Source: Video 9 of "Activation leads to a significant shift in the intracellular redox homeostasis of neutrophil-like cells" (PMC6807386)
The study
The authors made a human myeloid cell line (PLB-985, differentiated into neutrophil-like cells with DMSO and interferon-γ) that carries the redox sensor roGFP2 in its cytoplasm, and used it to follow the thiol redox state of the host cell after stimulation with PMA or bacteria.

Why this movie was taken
It is one of eight single-cell movies (Videos 2-9) from one field of live cells mixed with antibody-opsonised E. coli expressing mCherry, about 100 bacteria per cell, without inhibitor. It follows the cell labelled Cell 8. The opening card shows the field in green with eight numbered outlines (Cell 8 in red) and a plot of the 405/488 nm excitation ratio against time. Ratiometric images use a false-colour scale from 0.1 (blue) to 1.0 (red); a higher ratio means more oxidised roGFP2. The closing card puts the first and last ratio images side by side. Printed clock 31.26 to 59.94 min; scale bar 5 µm. The frame interval is not stated, and whether a separate mCherry view is shown mid-movie is unsure.

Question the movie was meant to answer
Does the roGFP2 ratio of this individual cell change during co-incubation with bacteria, and if so when, how fast, and in what relation to any contact with or uptake of bacteria?

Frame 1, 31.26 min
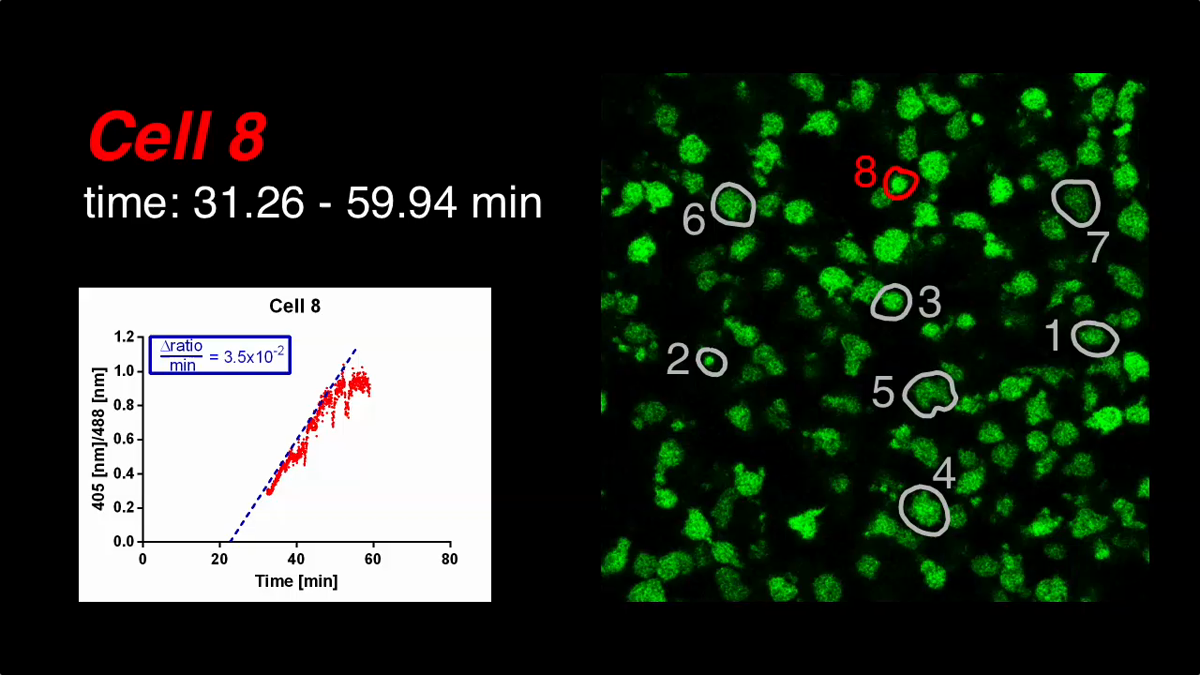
These neutrophil-like PLB-985 cells are built to engulf and kill bacteria. In neutrophils generally, antibody on a bacterium engages Fc receptors, actin pulls the membrane around it, and the NADPH oxidase NOX2 assembles on the phagosome and pumps electrons to oxygen inside. The superoxide becomes hydrogen peroxide, and myeloperoxidase can turn that into hypochlorous acid. In this cell line, E. coli carrying roGFP2 probes are oxidised within seconds of being engulfed, and this needs NOX2 (PMC5839695). The experiment asks whether this chemistry reaches the host's own cytosol. There, roGFP2 forms a disulfide when oxidised, either through glutaredoxin and glutathione or directly by strong oxidants, while NADPH-dependent glutathione reductase pulls it back.

The field is crowded with roGFP2-expressing cells, rounded to irregular in shape; Cell 8 is small, compact and close to neighbours. This view carries no redox or bacterial signal, so contact or uptake cannot be judged yet.

The plot summarises the whole recording: Cell 8 stays near 0.29, a fairly reduced cytosol, for about a minute, then climbs with a fitted slope of 0.035 per minute. The climb is stepped, with a shoulder near 0.5, and it levels off around 0.9-0.95 after roughly 50 min. Oxidant supply therefore outpaces reduction over tens of minutes. The plateau probably means the sensor is nearly fully oxidised. Dips of about 0.1-0.2 near 42, 49 and 53 min could be partial re-reduction, or movement and focus changes. Because the climb starts within a minute of the first points, the trigger may predate the recording.

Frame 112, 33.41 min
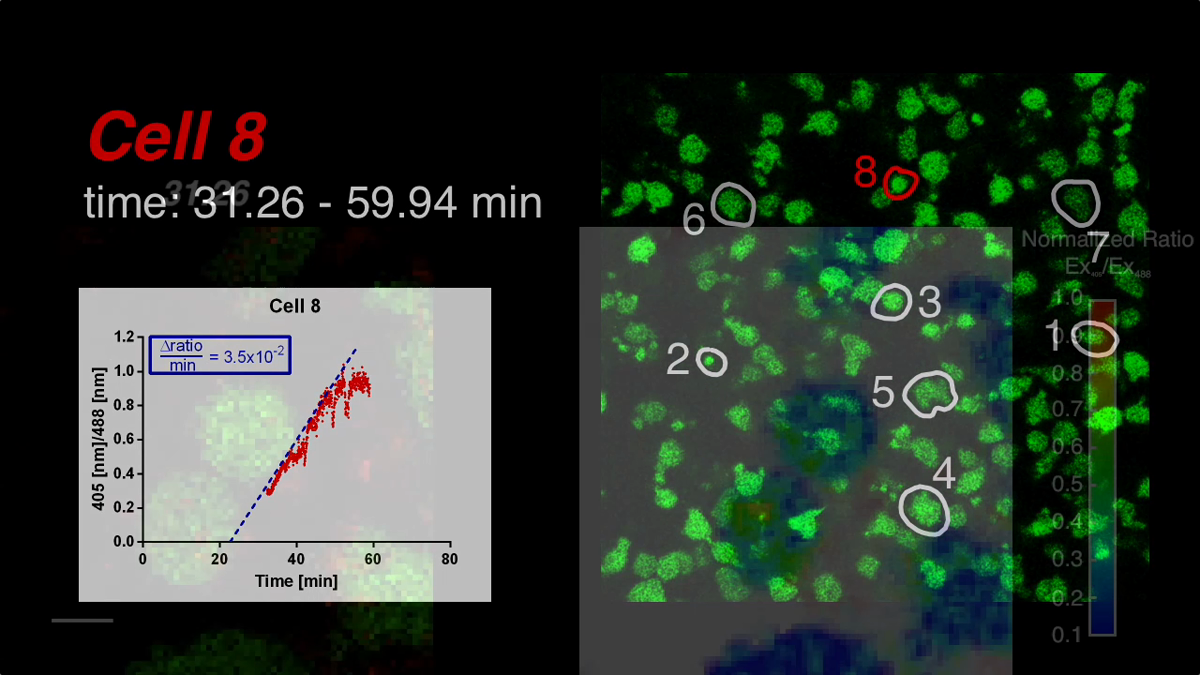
No biological time has visibly passed: the printed clock coming into view still reads 31.26 min, so this is the starting state of Cell 8 as the recording opens. Its cytosol is still largely reduced. The rounded cell at the centre, presumably Cell 8, gives a low ratio that fits the plot's start near 0.3, so glutathione and NADPH-dependent reduction are probably still holding most of the roGFP2 in its dithiol form.

The neighbours do not share one redox state. Several look about as reduced or more so, while the cell just below and to one side seems to contain a patch of higher ratio, perhaps because it met bacteria earlier. The overlapping views make these values provisional.

Faint mCherry specks lie in the spaces beside the cells, so opsonised E. coli are probably already within reach. None can yet be placed inside Cell 8, so whether uptake has begun remains open.

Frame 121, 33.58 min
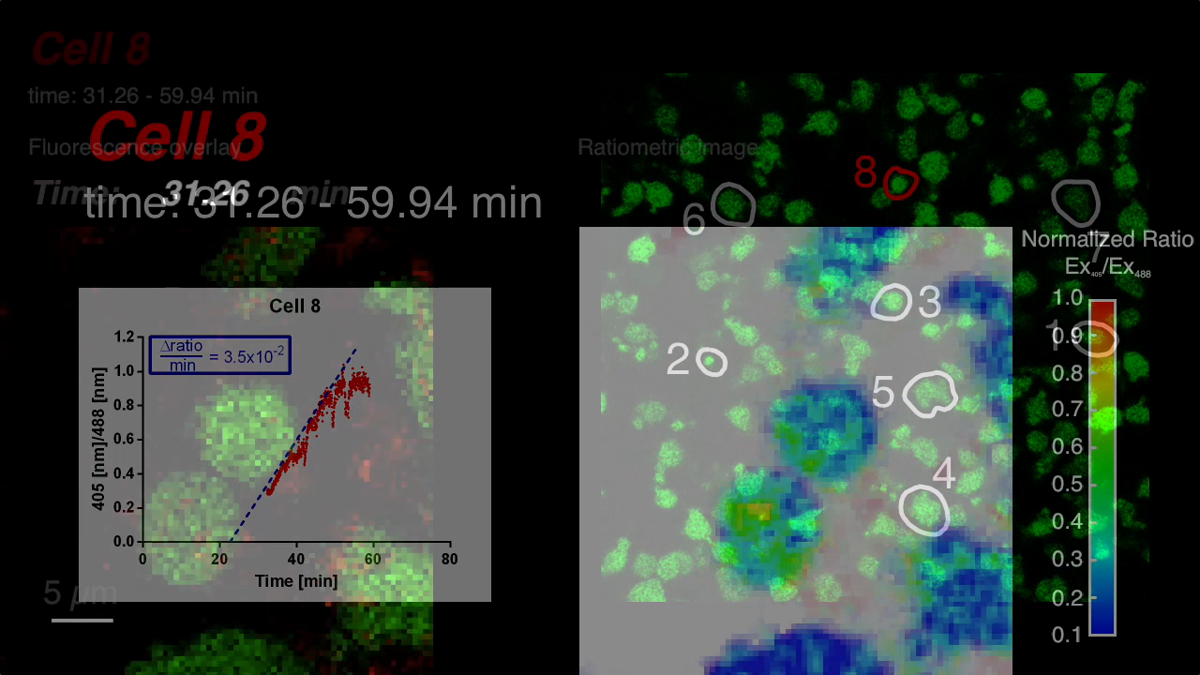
Cell 8 has not visibly changed: the clock still reads 31.26 min, and the clearer picture is only the opening card fading. Its starting state is now firmer. Most of its cytosol sits near 0.2–0.35, so reduction is still keeping up with oxidant supply. Slightly higher values along the side toward its oxidised neighbour are uncertain while the views overlap.

That neighbour does hold a patch near 0.6–0.8 in an otherwise more reduced cell, while other cells nearby read about 0.1–0.2. Cells sharing one bath therefore differ, which suggests oxidation depends on each cell's own activation or bacterial encounters. The patch might mark oxidant leaking from a phagosome, but no bacterium can be resolved there.

The mCherry signal is clearer as loose clusters in the gap beside Cell 8, largely on the side away from that neighbour. Bacteria are within reach, but the signal does not yet show attachment or uptake.

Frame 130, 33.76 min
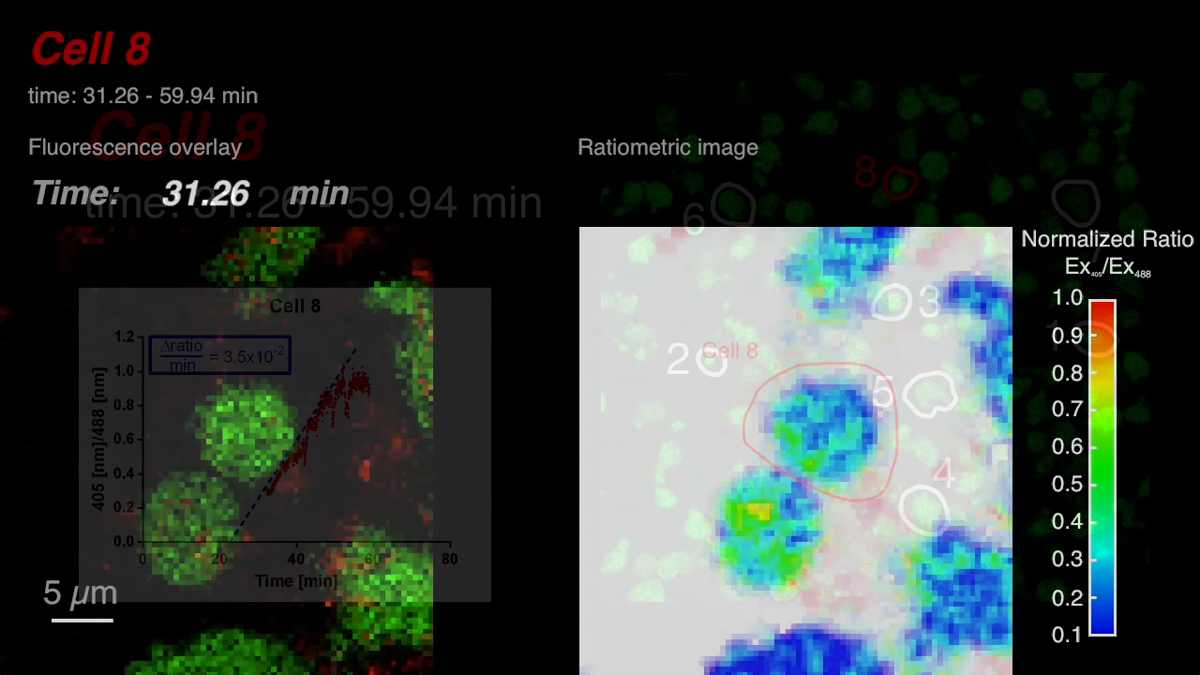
Cell 8 has not moved forward in time: the clock still reads 31.26 min as the opening card fades. The outline now appearing confirms that the central rounded cell is Cell 8, which was only presumed before.

Most of its cytosol reads about 0.2-0.4, so reduction still largely holds. The higher values toward the oxidised neighbour persist as the overlap clears, near 0.5 in places, so they are less likely to come from the card. They need not mark a local oxidant source, because free roGFP2 should diffuse across a cell about 8 µm wide within seconds, faster than this slow oxidation. Pixel noise or local 405 nm-excited background could contribute, and the same caution applies to the neighbour's patch near 0.7.

Weak mCherry signal lies close to Cell 8's lower flank, with brighter clusters farther away. Contact is therefore possible, but a single view cannot separate a bound bacterium from one lying alongside, and none is clearly inside.

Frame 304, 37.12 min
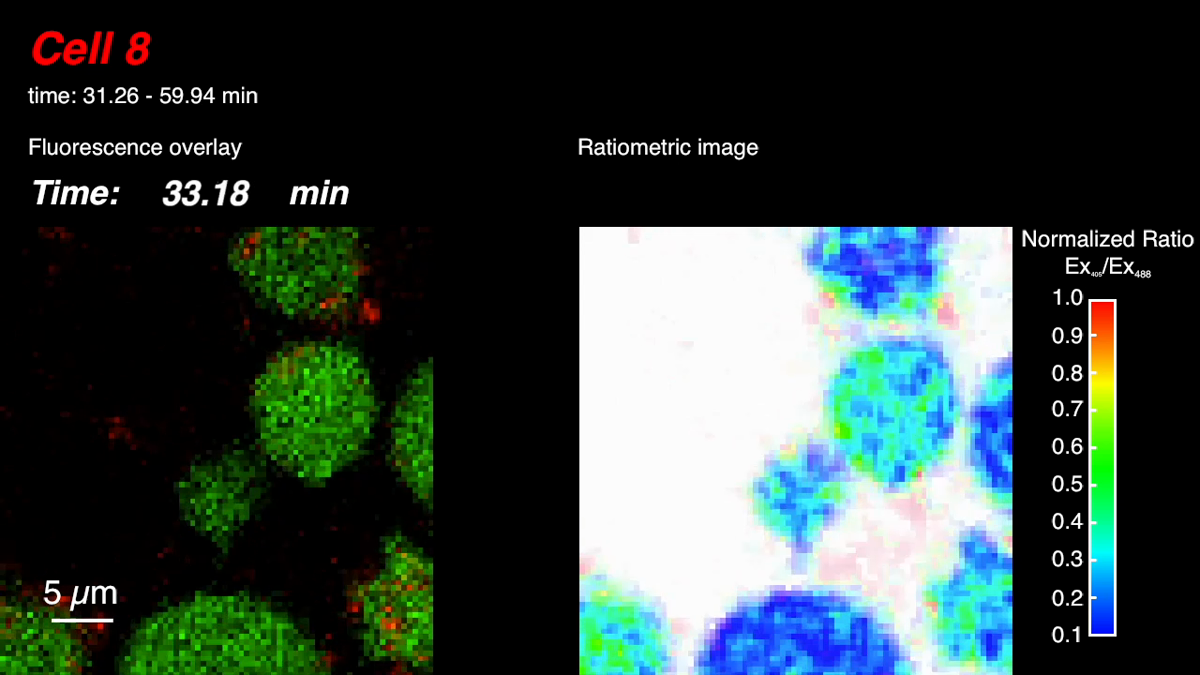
Cell 8 is motile, and its cytosol begins to oxidise. By the clock, 1.9 min pass. The ratio stays near 0.26-0.27 for the first minute, then rises across the cell to about 0.31-0.32 by 33.2 min. The step is small but steady from one view to the next, and its broad distribution fits a sensor mixing through the cytosol. Oxidant supply is therefore probably just starting to outrun reduction within these minutes.

The cell moves several micrometres toward the upper cell. Midway it pushes out a blunt lobe on its leading side and stretches to about 15 µm, then rounds up again, probably an actin-driven pseudopod being extended and filled. Its profile widens from about 8 to 11 µm, nearly doubling in area, through spreading or a different optical section.

Weak mCherry signal now overlies Cell 8's flank facing the upper cell, whose margin carries brighter clusters. Contact is plausible, uptake unproven.

The lower neighbour's high-ratio patch shrinks to a spot and disappears as the cell's visible section shrinks. Its mCherry cluster briefly brightened on the opposite side, which weakens my earlier phagosome-leak suggestion.

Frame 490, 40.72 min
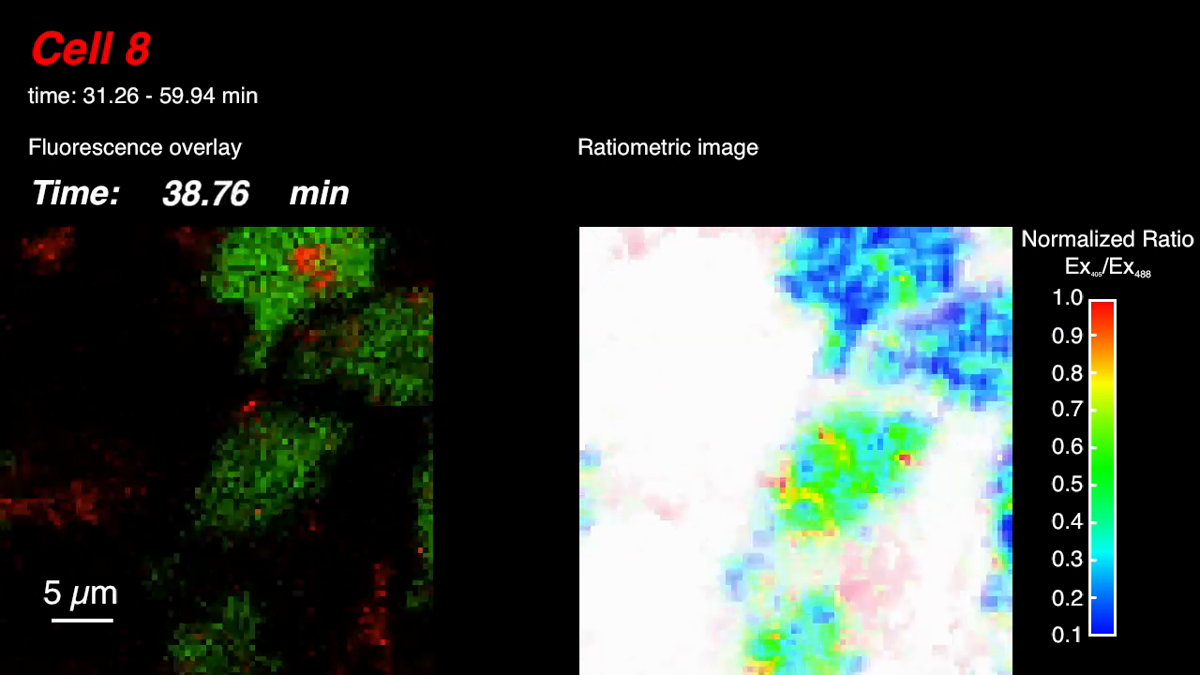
Cell 8's cytosol oxidises clearly, then pauses. Over 5.6 min by the clock, its ratio climbs from about 0.32 to 0.53-0.57 by 36.5 min, roughly 0.06 per minute or slightly more, so oxidant delivery is outrunning its glutathione- and NADPH-dependent reduction. From there to 38.8 min it stops rising and eases to about 0.5. The pause probably means that supply slackened or reduction briefly caught up, although a changing optical section could contribute. The ratio is raised across the whole cell, as expected for a mixing sensor; scattered values above 0.7 along one flank are probably noise or signal from bacteria lying there.

Cell 8 stays motile: it extends a side lobe, stretches to about 17 µm between its neighbours, and narrows into a lobe again before becoming angular, probably through repeated actin-driven protrusion. A rounded sensor-bearing body about 6 µm wide emerges beside its upper end near 35.3 min and lies apart by 36.5 min at about 0.45. It may be a shed piece, a process joined outside this plane, or a small second cell. Movement survives this degree of oxidation.

mCherry signal lines its flank early, then its opposite end, and a bright cluster now sits at its upper margin. Repeated contact is likely, but uptake remains unproven. An upper neighbour overlies a brighter mCherry patch yet stays near 0.2, so visible bacterial association alone does not predict cytosolic oxidation; activation or timing may differ.

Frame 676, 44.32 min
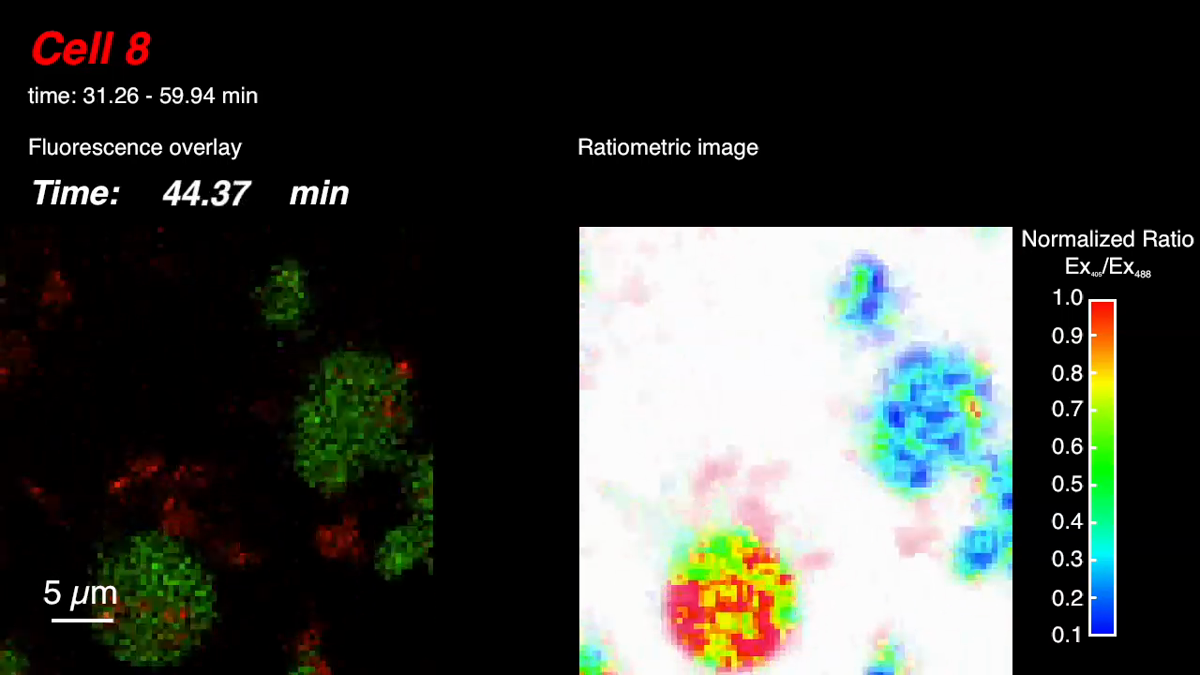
Cell 8's oxidation restarts and runs at its fastest. Over 5.6 min by the clock, its ratio rises from about 0.5 to roughly 0.83: it is still near 0.5 until about 39 min, climbs at about 0.09 per minute to 0.72 by 41.4 min, then slows to about 0.03 per minute. High values fill the cell, as expected when a mixing sensor becomes mostly disulfide. NOX2-derived hydrogen peroxide or hypochlorous acid is a likely driver, but the movie does not identify the oxidant. I see no fall near 42 min. The plotted dip there is more likely signal from a close, reduced neighbour when Cell 8's profile shrank at about 40.6 min, if the plot runs somewhat late against the clock.

Cell 8 keeps changing shape, broadening and then stretching into a lobe, before rounding up for the last two views. Lost protrusion is possible, but it has rounded before.

As the fast rise begins, at 39.2-39.9 min, an mCherry cluster lies within Cell 8's profile near its upper margin, and a second one follows. From about 43 min a larger group touches that margin. Uptake is more plausible though not proven in depth, and oxidation was already under way. The upper neighbour keeps a much brighter mCherry patch near 0.2 until at least 41.6 min, so bacterial load alone still does not predict oxidation. Another cell, partly in view beyond it at 42.2-43.2 min, reads about 0.7-0.8, so strong oxidation is not peculiar to Cell 8.

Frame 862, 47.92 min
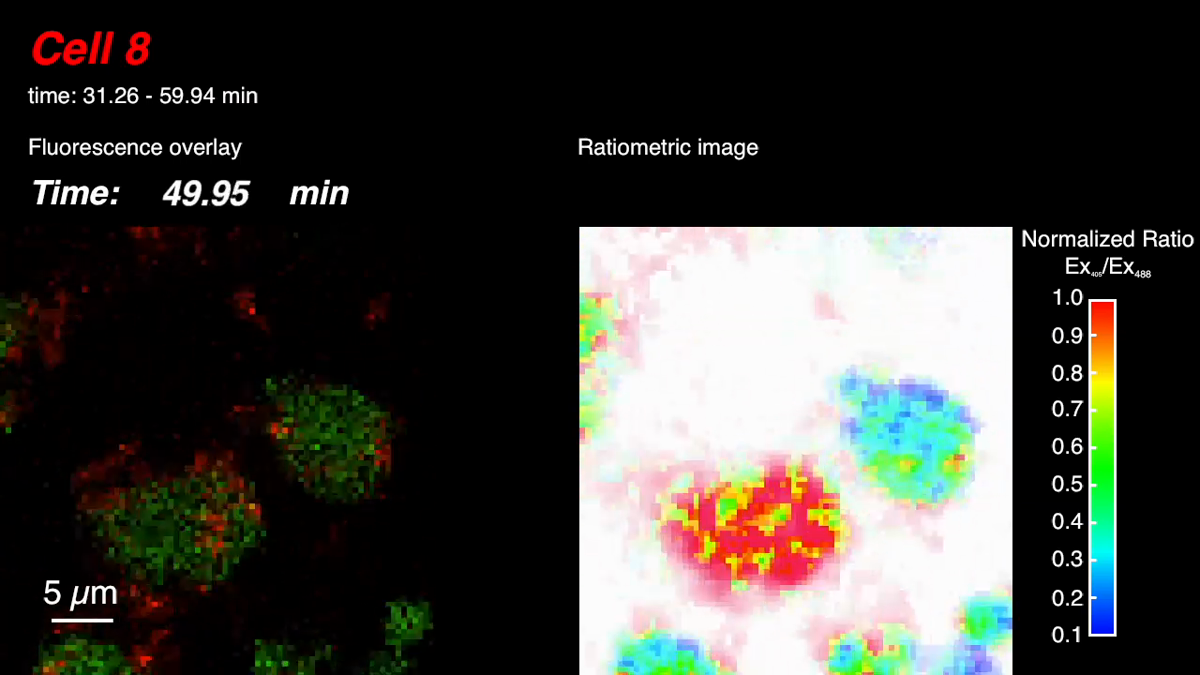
Cell 8's roGFP2 is now close to fully oxidised, so its cytosolic ratio is approaching a ceiling. It rises from about 0.83 to 0.87 by 45 min, then creeps to about 0.9 by 49.9 min, near 0.01 per minute. The slowdown probably reflects few dithiol sensors remaining, so it need not mean that oxidant production has stopped. I see no clear re-reduction near 49 min. At 47.6-47.9 min Cell 8 dims and a less oxidised cell lies against it, which looks like a focus change and may account for the plotted dip if the plot runs late.

The earlier rounding was temporary: Cell 8 sends up a lobe near an mCherry cluster at 45.3-45.9 min and becomes irregular. A small sensor-bearing body with a similar ratio, about 0.88, appears beside it at 47.1 min and is bridged to it by 47.3 min. By 48.6 min the joined profile is a crescent about 22 µm long, and by 49.9 min it is a compact oval again. The body may be a fragment, a neighbour, or a lobe of Cell 8 returning to this plane. Strong oxidation has not abolished shape change.

mCherry specks lie along the hollow of the crescent and its upper margin, and from about 49.1 min a bright streak lies within the profile. This strengthens the case for uptake, although a bacterium above or below remains possible. The crescent is suggestive of engulfment, but may simply come from two bodies joining. The neighbour carries mCherry yet stays near 0.3-0.4.

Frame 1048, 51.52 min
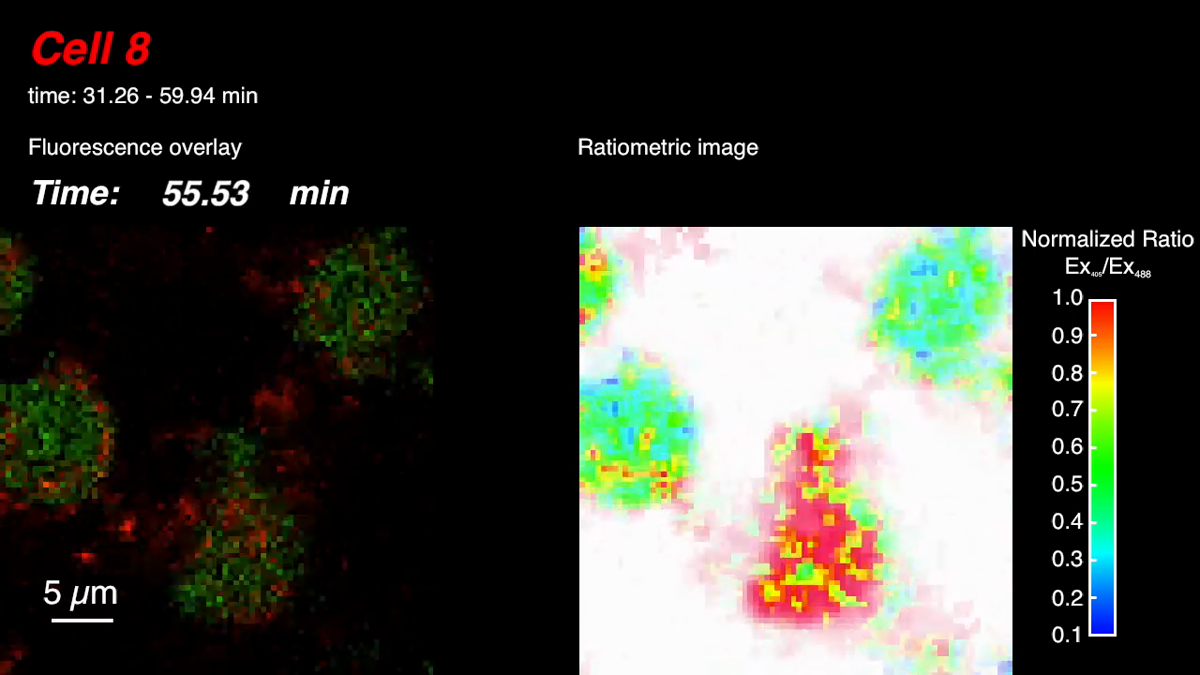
Cell 8's cytosol has reached an oxidised plateau. Over 5.6 min by the clock, its ratio averages about 0.9-0.93, with much of the cell at the top of the scale; scattered lower values look like noise in a dim cell. I see no clear dip around 53 min. The plotted dip may instead belong to 50.5-51 min, when Cell 8's profile fades to less than half its area, its neighbour shrinks too and less oxidised cells appear close by, a probable focus change. Without visible re-reduction, oxidant supply probably continues, or glutathione- and NADPH-dependent recovery is impaired; a nearly saturated sensor cannot tell these apart.

Cell 8 still changes shape: as it returns to focus it carries a side lobe at 51.2-51.6 min, which is gone by 52.1 min, then it is oval to rounded until 54.6 min. It next sends a lobe toward a nearby mCherry cluster, stretching to about 16-18 µm. Its cytoskeleton, probably actin, therefore still works after several minutes of near-maximal oxidation.

mCherry signal stays within its profile as it moves and reshapes, and is clearly stronger there than in the first minutes, favouring internalised or firmly attached bacteria over chance overlap, though depth remains unresolved. The neighbour now alongside carries mCherry on its rim yet averages only about 0.4-0.5, so association alone still does not predict oxidation.

